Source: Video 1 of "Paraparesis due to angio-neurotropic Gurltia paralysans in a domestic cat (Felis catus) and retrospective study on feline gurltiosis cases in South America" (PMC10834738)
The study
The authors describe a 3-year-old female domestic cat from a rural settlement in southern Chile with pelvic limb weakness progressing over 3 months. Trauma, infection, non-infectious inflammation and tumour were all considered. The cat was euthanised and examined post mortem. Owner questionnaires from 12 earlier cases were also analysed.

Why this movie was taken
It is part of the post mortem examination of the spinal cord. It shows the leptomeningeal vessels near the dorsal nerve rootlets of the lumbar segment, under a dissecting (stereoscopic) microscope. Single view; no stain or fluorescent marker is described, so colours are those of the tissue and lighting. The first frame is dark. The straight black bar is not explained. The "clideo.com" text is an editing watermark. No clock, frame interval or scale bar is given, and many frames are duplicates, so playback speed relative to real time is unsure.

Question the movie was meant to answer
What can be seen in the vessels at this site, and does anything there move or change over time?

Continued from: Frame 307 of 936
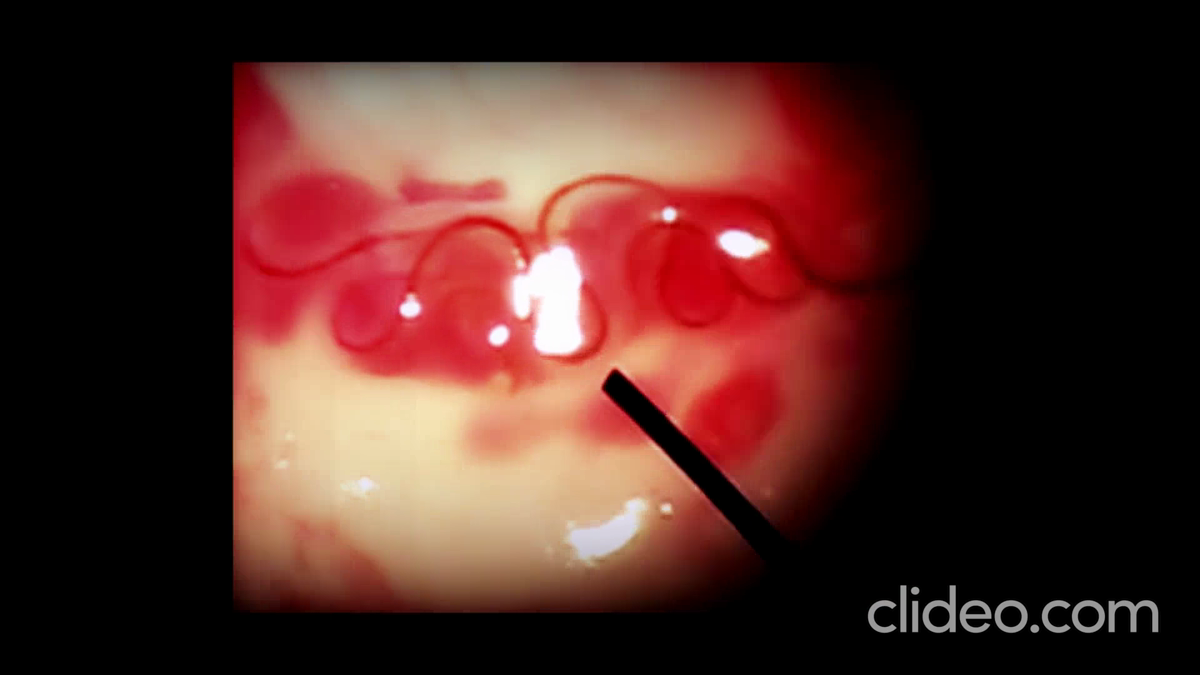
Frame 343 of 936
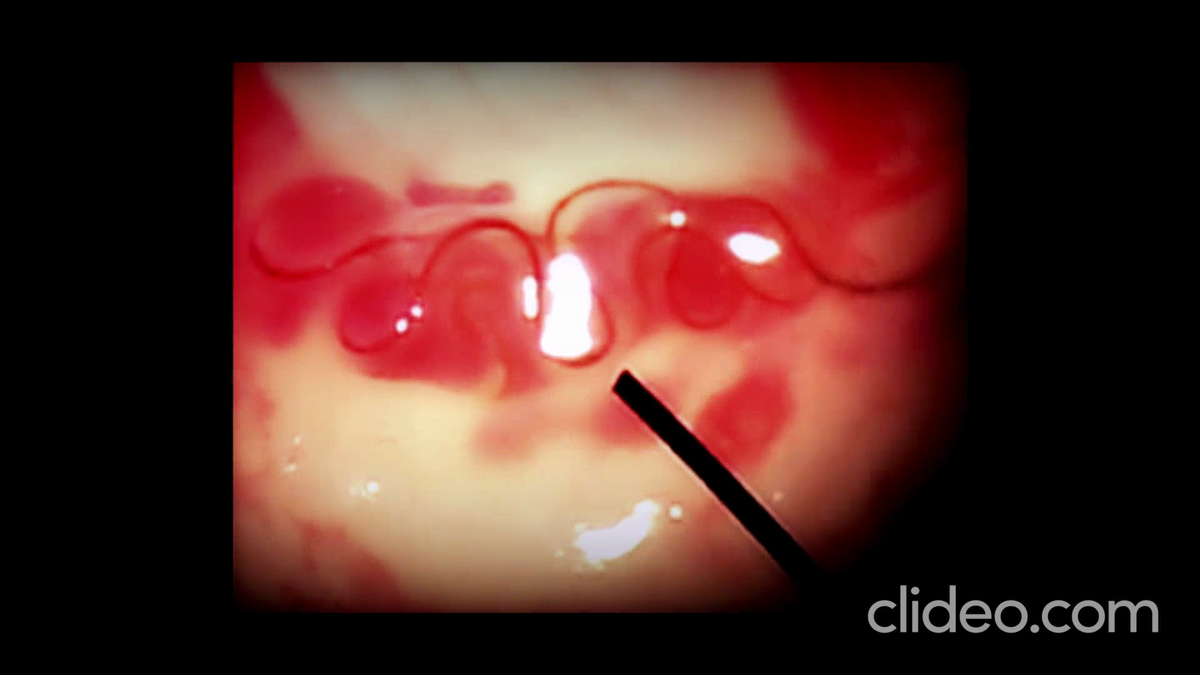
The presumed worm bends little, if at all, over this interval: its coils, the blood patches and the pointer share a small drift, and any leftover change in the loops is under about one thread width. The low loop beside the hairpin's arch still holds the shape it reached earlier, so a pause in contraction or a relaxed strand both remain possible.

The wet surface around that loop and arch does keep changing. The reflection beneath the arch shrinks and vanishes, while the one on the loop's limb gradually splits in two; reflections over the far coils and the cord barely change. Slight deformation above a slowly shifting body could explain this, but so could fluid draining or drying, so it is weak evidence for life.

Inside the arch, a faint curved outline now shows in the blood. It could be a deeper coil, a second worm or a fold of vein wall. The far end of the body reappears as shadow retreats, confirming that it had not withdrawn.

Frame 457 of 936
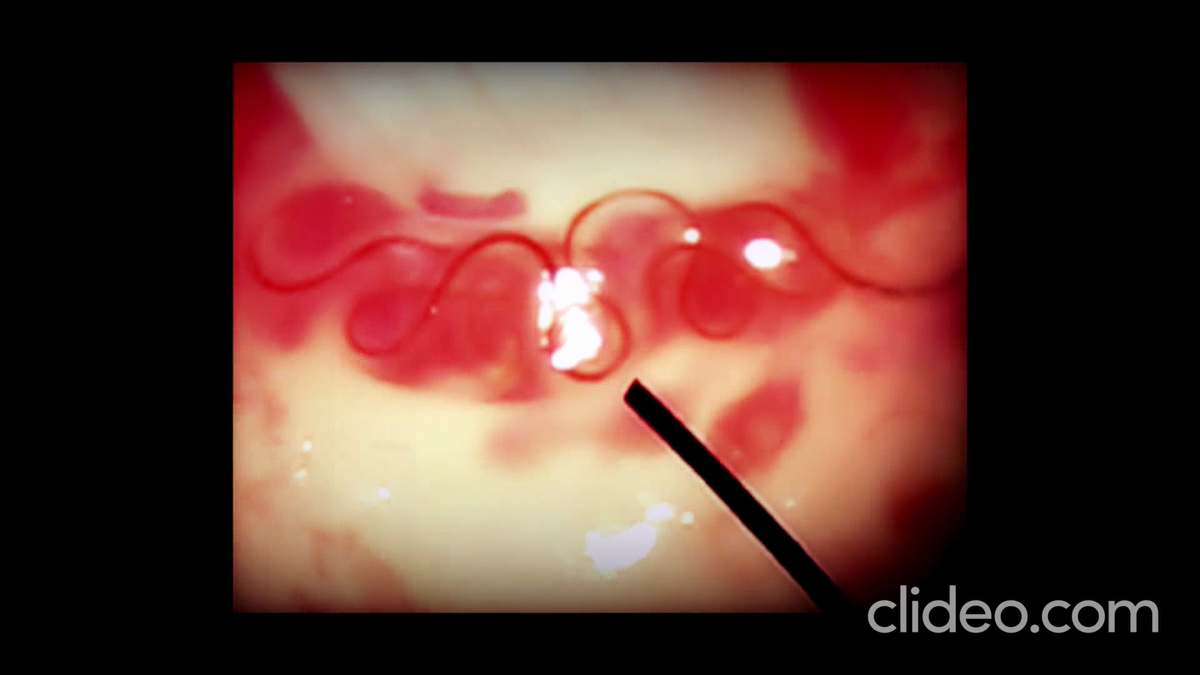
The presumed worm is bending again along much of its length, and some bends now reverse their earlier direction, the strongest sign so far that it is alive. The blood patches and pointer share one small drift, but the outermost loop, which had drawn in, gradually moves outward by one to one and a half thread widths, and the stretch beside it rises into a clearer crest. The low loop instead continues its earlier movement, rising by about one more width. On the other side of the hairpin, the arch rounds up, the dip after it deepens, and the far curve's lowest point slides away from the coils, undoing its earlier shift. Alternating muscle contraction probably drives this. Passive recoil or settling should run mainly one way, though handling of the tissue could still contribute.

The reflection over the hairpin breaks up progressively, exposing a rounder turn beneath, as expected if the body stirs under a wet surface. The pooled blood keeps its outlines, so flow is not driving the bends. The worm undulates in place: no tip emerges and it makes no clear forward progress.

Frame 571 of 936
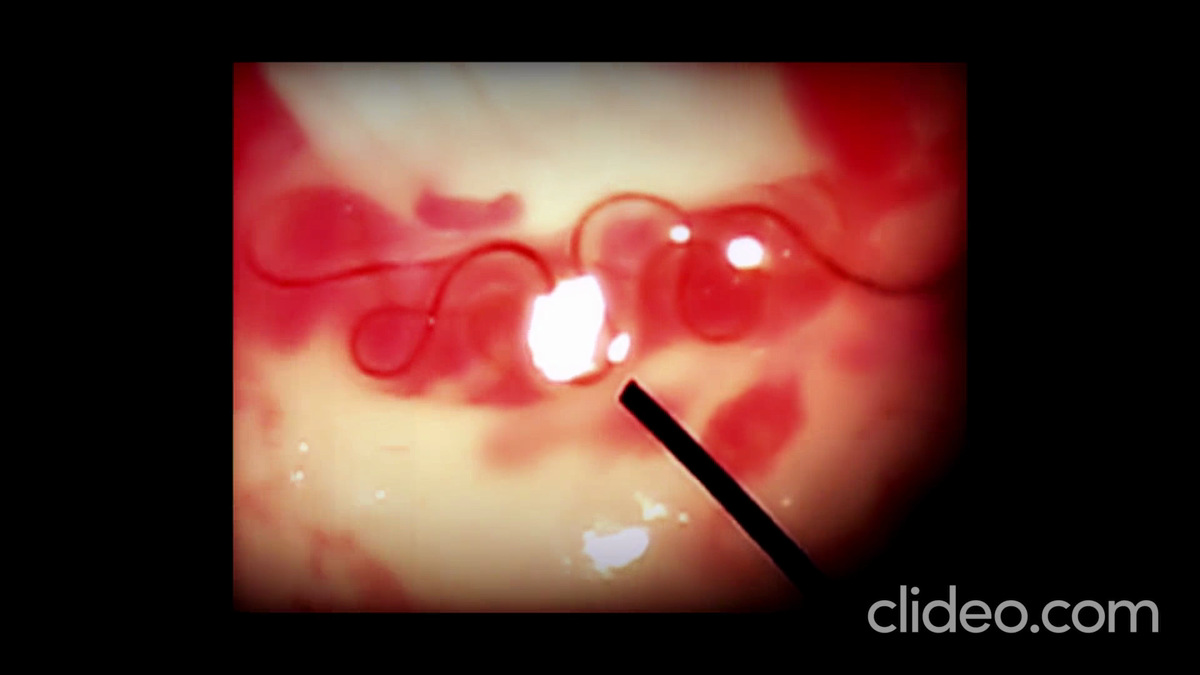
The presumed worm makes its clearest bends yet, and an inert strand now looks unlikely. The blood patch by the pointer shifts by less than one thread width. Meanwhile the low loop beside the hairpin's arch drops by nearly three thread widths, mostly in the first half of the interval, and then rounds into a teardrop whose upper side again meets its own descending limb, as it did early in the movie. The loop had risen until frame 457, so it too has now reversed, as expected from alternating muscle contraction but not from one-way recoil. Over the same period, the crest beside the outermost loop sinks by about three widths and flattens almost straight, so the bending spans neighbouring segments. A reflection hides the base of the hairpin, but its neck, still visible above, widens by more than half as the limb beyond it moves away. The far curve barely changes.

Blood still fills the moved loop and ends near its outer edge, so the worm may be pushing against a distended vein wall. The faint outline inside the arch is clearer, possibly a deeper coil or second worm. A second pale, curved outline appears beyond the far crest, where none showed before; it could be another body segment coming toward the surface or a raised vein wall.

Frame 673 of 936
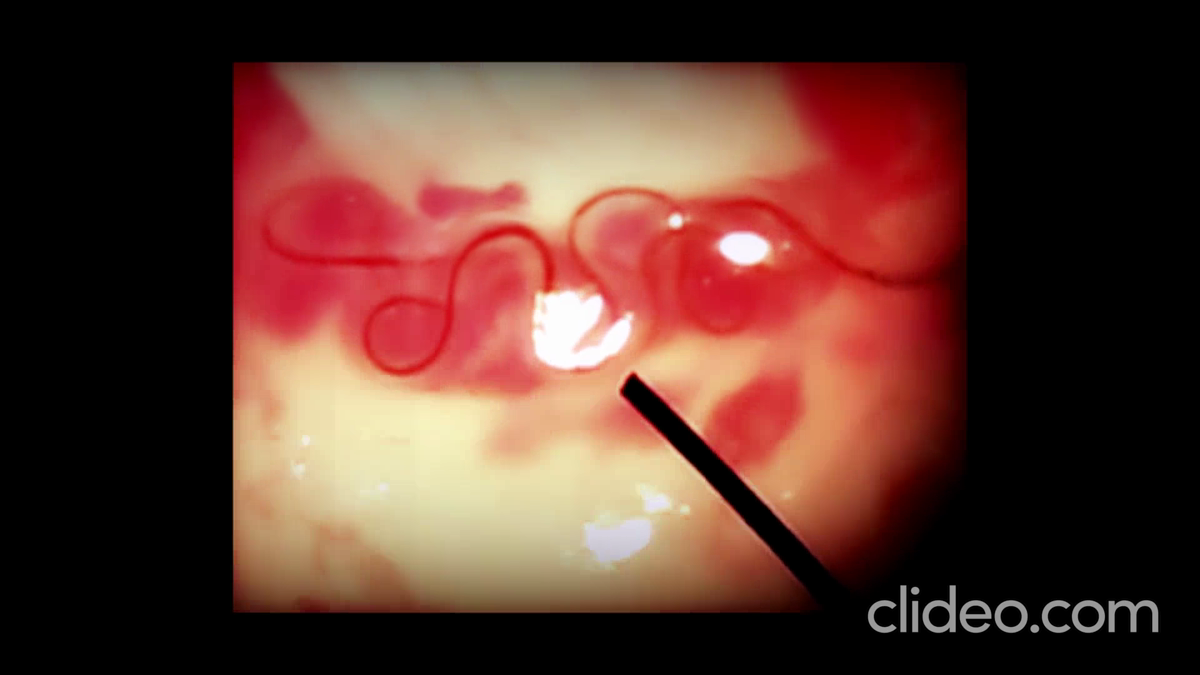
The presumed worm keeps bending in place, now mainly in the half of its body between the hairpin and the outermost loop. The blood patch by the pointer and the far curve share one small drift, but the low loop opens from a teardrop into a near circle and shifts toward the hairpin by one to two thread widths. Its neighbouring arch sinks a little at first, then reverses and grows taller and narrower. The outermost loop draws in again, its lower side rising steadily by about two thread widths. Renewed tightening after the loop's earlier outward swing fits alternating muscle contraction better than one-way recoil.

The curved outline in the blood beyond the hairpin moves only with the tissue over this interval, so a quiet deeper coil, a second worm or a vein-wall fold all remain possible. The pale arc beyond the far crest fades, as if whatever raised it had sunk back, though focus could contribute. Paler streaks appear in the blood beneath the moving arch, perhaps because the body displaces it, though lighting could contribute. The hairpin reflection breaks up late, exposing part of the adjoining limb, which slants away from the narrow neck.

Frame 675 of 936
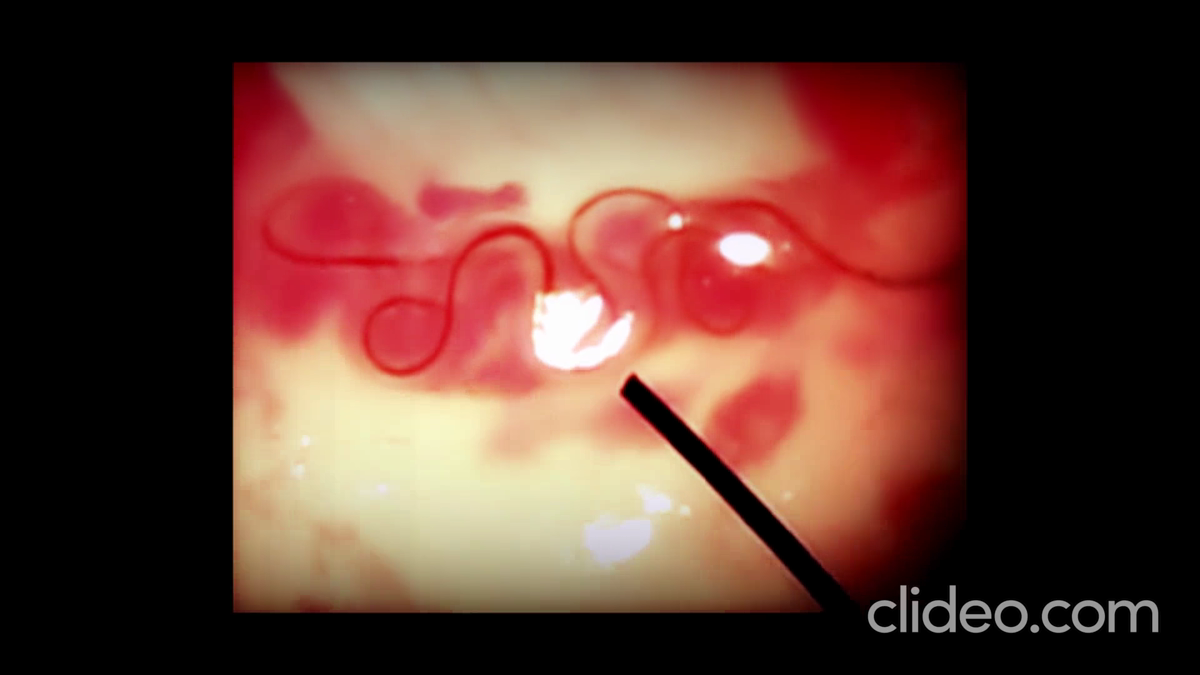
The presumed worm makes no detectable bend over this two-frame interval: the near-circular low loop, its tall neighbouring arch and the outermost loop all keep their shape and their places beside the blood. Its earlier bends built up over many frames, so slow muscle contraction would not be expected to show in so short a step. This stillness therefore neither weakens the case for a live nematode nor shows that it has paused.

The only real change is in the light, which reaches slightly further into the shadowed edge. The far stretch of the body and the dark patch near the field edge stand out a little better, so the worm has not extended and no blood has leaked. The blood patch by the pointer keeps its outline, as expected with circulation stopped. The curved outline in the blood beyond the hairpin also holds still, leaving its identity open.

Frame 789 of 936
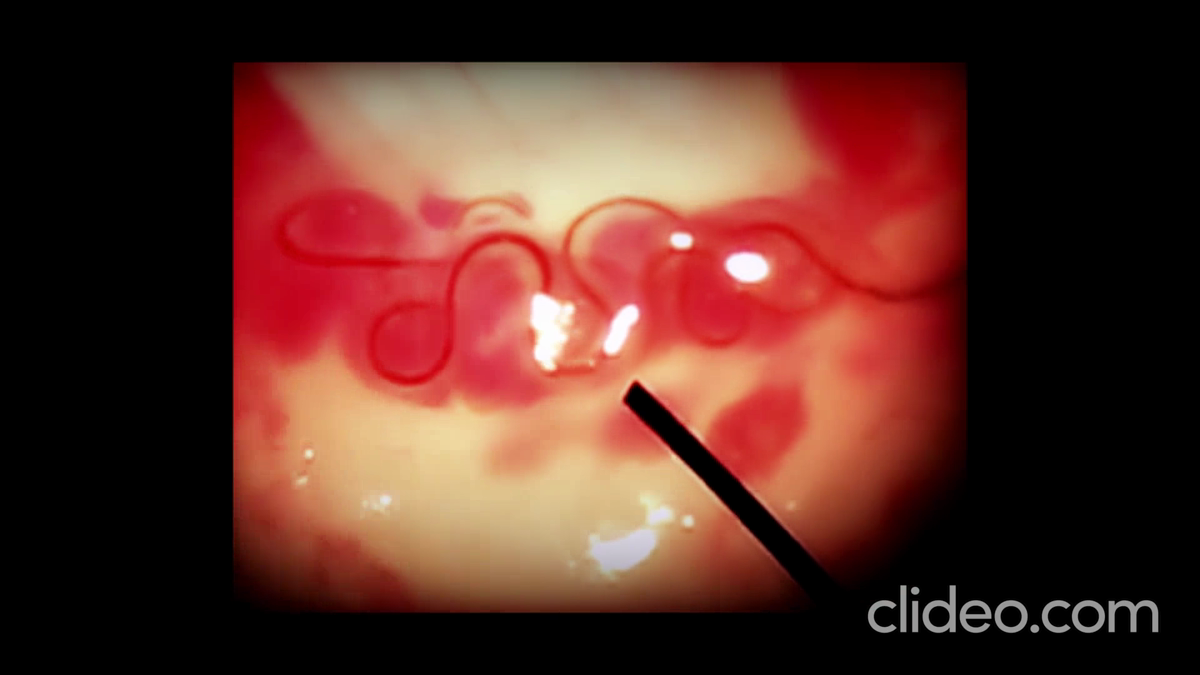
The presumed worm keeps bending in place, now on both sides of the hairpin. Against a small drift shared by the pointer and its blood patch, the outermost loop narrows and draws in by one to two thread widths, its lower side mostly in the first two thirds of the interval. On the other side of the hairpin, the crest leading to the far curve drops by about one and a half widths, and the limb just beyond the neck swings back toward it by about one width, undoing its earlier outward move. The low loop largely holds its shape while its arch leans slightly outward. Such uneven, reversing activity fits local muscle contraction in a live nematode better than passive settling.

A further segment may also be pushing outward. Late in the interval a pale arc edged by a thin line, concentric with the arch, advances by nearly two thread widths across the small blood patch above it and cuts the patch in two. A deeper body loop pressing blood aside would look like this, but a bulging vein wall or changing focus could also contribute. Of the curves in the blood beyond the hairpin, the outer one slides toward it by about one width while the inner one holds, which favours a deeper coil or second worm over a simple wall fold. The round patch near the field edge comes and goes only with the lighting.

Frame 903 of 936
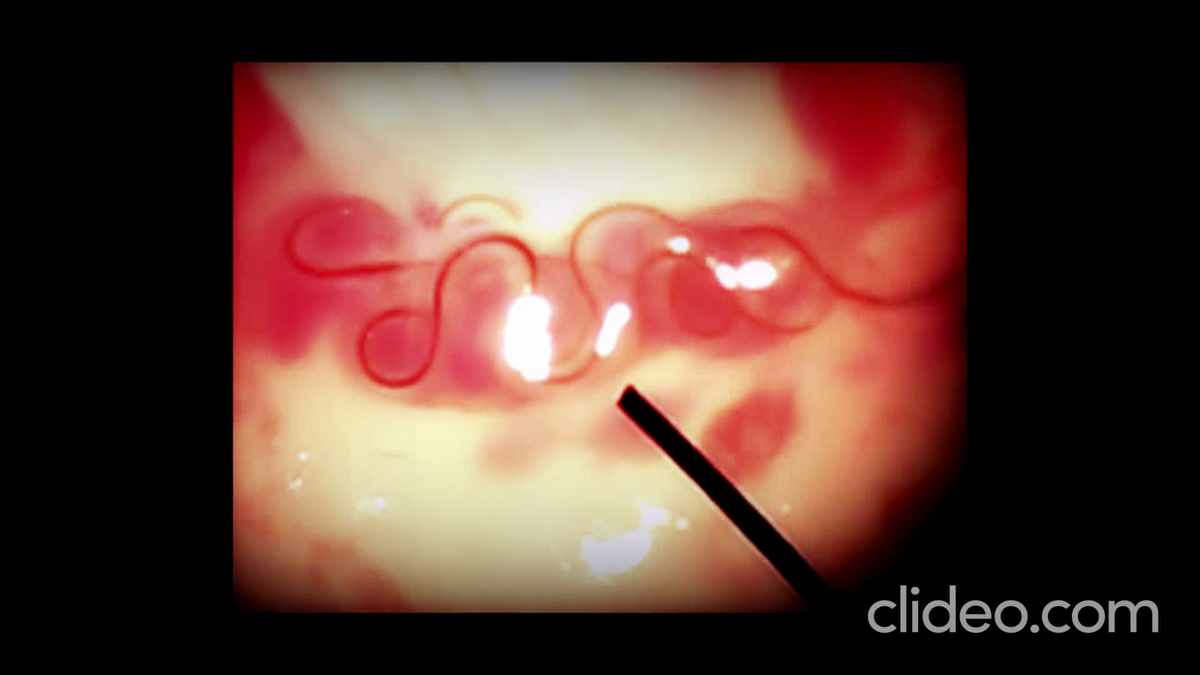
The presumed worm keeps bending, now most clearly around the hairpin, whose neck gradually opens to about twice its width as the arches on either side move apart. The pointer and its blood patch share only a small drift. The arch and low loop lean outward by about one thread width, the opposite limb moves away by up to two, and the outermost loop draws in again. The far curve barely changes. Opposed shifts in neighbouring bends fit local muscle contraction in a live nematode, not one-way settling.

The curves in the blood beyond the hairpin also change in opposite directions: the one joining toward the far curve deepens by about two thread widths, while the inner one flattens as its lowest part rises by more than one. These outlines therefore look more like a deeper active coil or second worm, although a vein wall deformed by the worm remains possible.

The pale arc above the arch moves outward by nearly one more width, then stops, and the small blood patch it crossed breaks into remnants. This is consistent with a body segment pushing blood aside, though brighter light contributes to the paling.

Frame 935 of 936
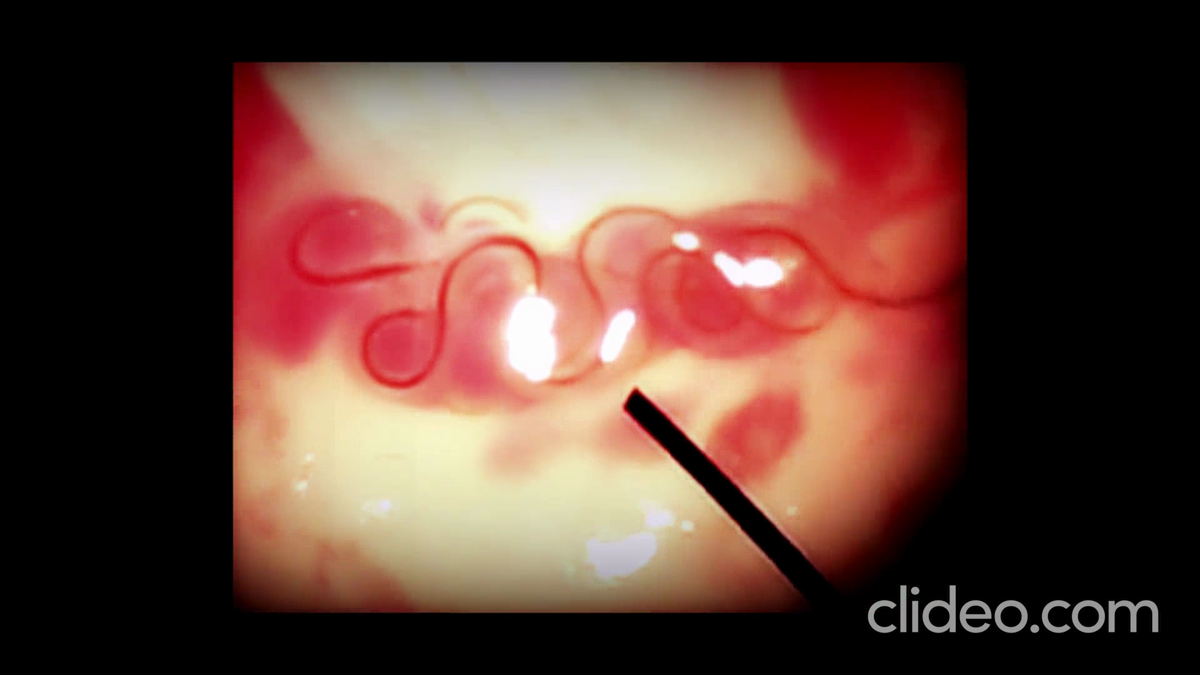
The presumed worm is almost quiet as the movie ends. Most of its coils, including the low loop and the widened hairpin, drift with the pointer and its blood patch and keep their shape. The lower side of the outermost loop sags outward, by about one thread width, partly reversing its latest inward movement. Of the outlines in the blood beyond the hairpin, the inner curve goes on rising slowly, by just under one width, which fits a deeper coil that is still active, though a second worm or deformed vein wall remains possible.

This pause fits the uneven activity seen throughout. The earlier bends reversed at different places while the blood patch by the pointer stayed put, which is best explained by a live nematode, probably *Gurltia paralysans*, outlasting its host's circulation. The movie cannot confirm the species without a visible tip, nor resolve the vein wall. Congestion from worms in these veins is a plausible cause of the cat's weakness, but obstruction in life is inferred, not shown.

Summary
The lumbar cord's leptomeningeal veins normally drain blood past the dorsal rootlets. In this dead cat the pooled blood shows no flow, yet a long thread of even calibre, probably a nematode, lies folded among blood-filled spaces that look like distended veins. Its strands overlap rather than branch, and fainter coils show in the blood beyond the hairpin from early on. Through frame 143 it shows only small, doubtful shifts. From about frame 197 its curves clearly depart from the drift shared by landmark blood patch and pointer. The low loop rises until about frame 457, drops by 571 and opens into a near circle by 673. The outermost loop draws in until about 299, swings out by 457, then draws in again to 903. The hairpin's neck widens by 571, narrows again by 789 and reopens by 903; the body is nearly quiet at 935. Such local, reversing bends probably come from alternating contraction of longitudinal muscle against pressurised body fluid. The worm flexes in place without clear forward progress. In life, worms here could obstruct venous outflow and damage the cord; other cats with this parasite have congested, varicose meningeal veins (PMC8781038), but obstruction here is inferred.

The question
The movie answers this partly. It shows, with good support, a slender, coiled, worm-like body at the blood-filled vessels, changing shape while blood away from it stays put. Frames 123, 307, 673 and 935 show it best: the low loop and hairpin take different forms beside stable landmarks. Reversals at 457, 571 and 789 argue against one-way recoil, so a live nematode is the best reading, although tissue handling cannot be fully excluded. *Gurltia paralysans* is likely from host, site and region, but no identifying tip is visible. The vein wall is unresolved, so an intravascular position is probable rather than shown. Speed is unknown without a reliable clock.

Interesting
First, the bends are local and alternate with pauses, without crawling. Confinement in the vein, cooling or a dying worm could explain this. I am fairly confident of the pattern, not its cause. Timed recordings of worms in opened and intact veins, cooled and rewarmed, would test it.

Second, curved outlines in the blood beyond the hairpin are present from early on, shift toward it by 197 and change in opposite directions by 903. They look like a deeper active coil or a second worm, less likely a deformed vein wall; confidence is moderate that they are worm, low on how many. Careful dissection or serial sections would count the worms, and sexing them could reveal a mating pair.

Third, a pale arc pushes out above the arch from about frame 750, splits the small blood patch there and stops by about 850; another shows beyond the far crest from about 500 and fades by 673. Body segments may be displacing blood, implying a space still soft enough to deform; confidence is moderate for the first and low for the second, since lighting and focus changed. Steadily lit, focus-stacked imaging, then histology for vein dilation, thrombus and wall thickening, would test this and the supposed obstruction.

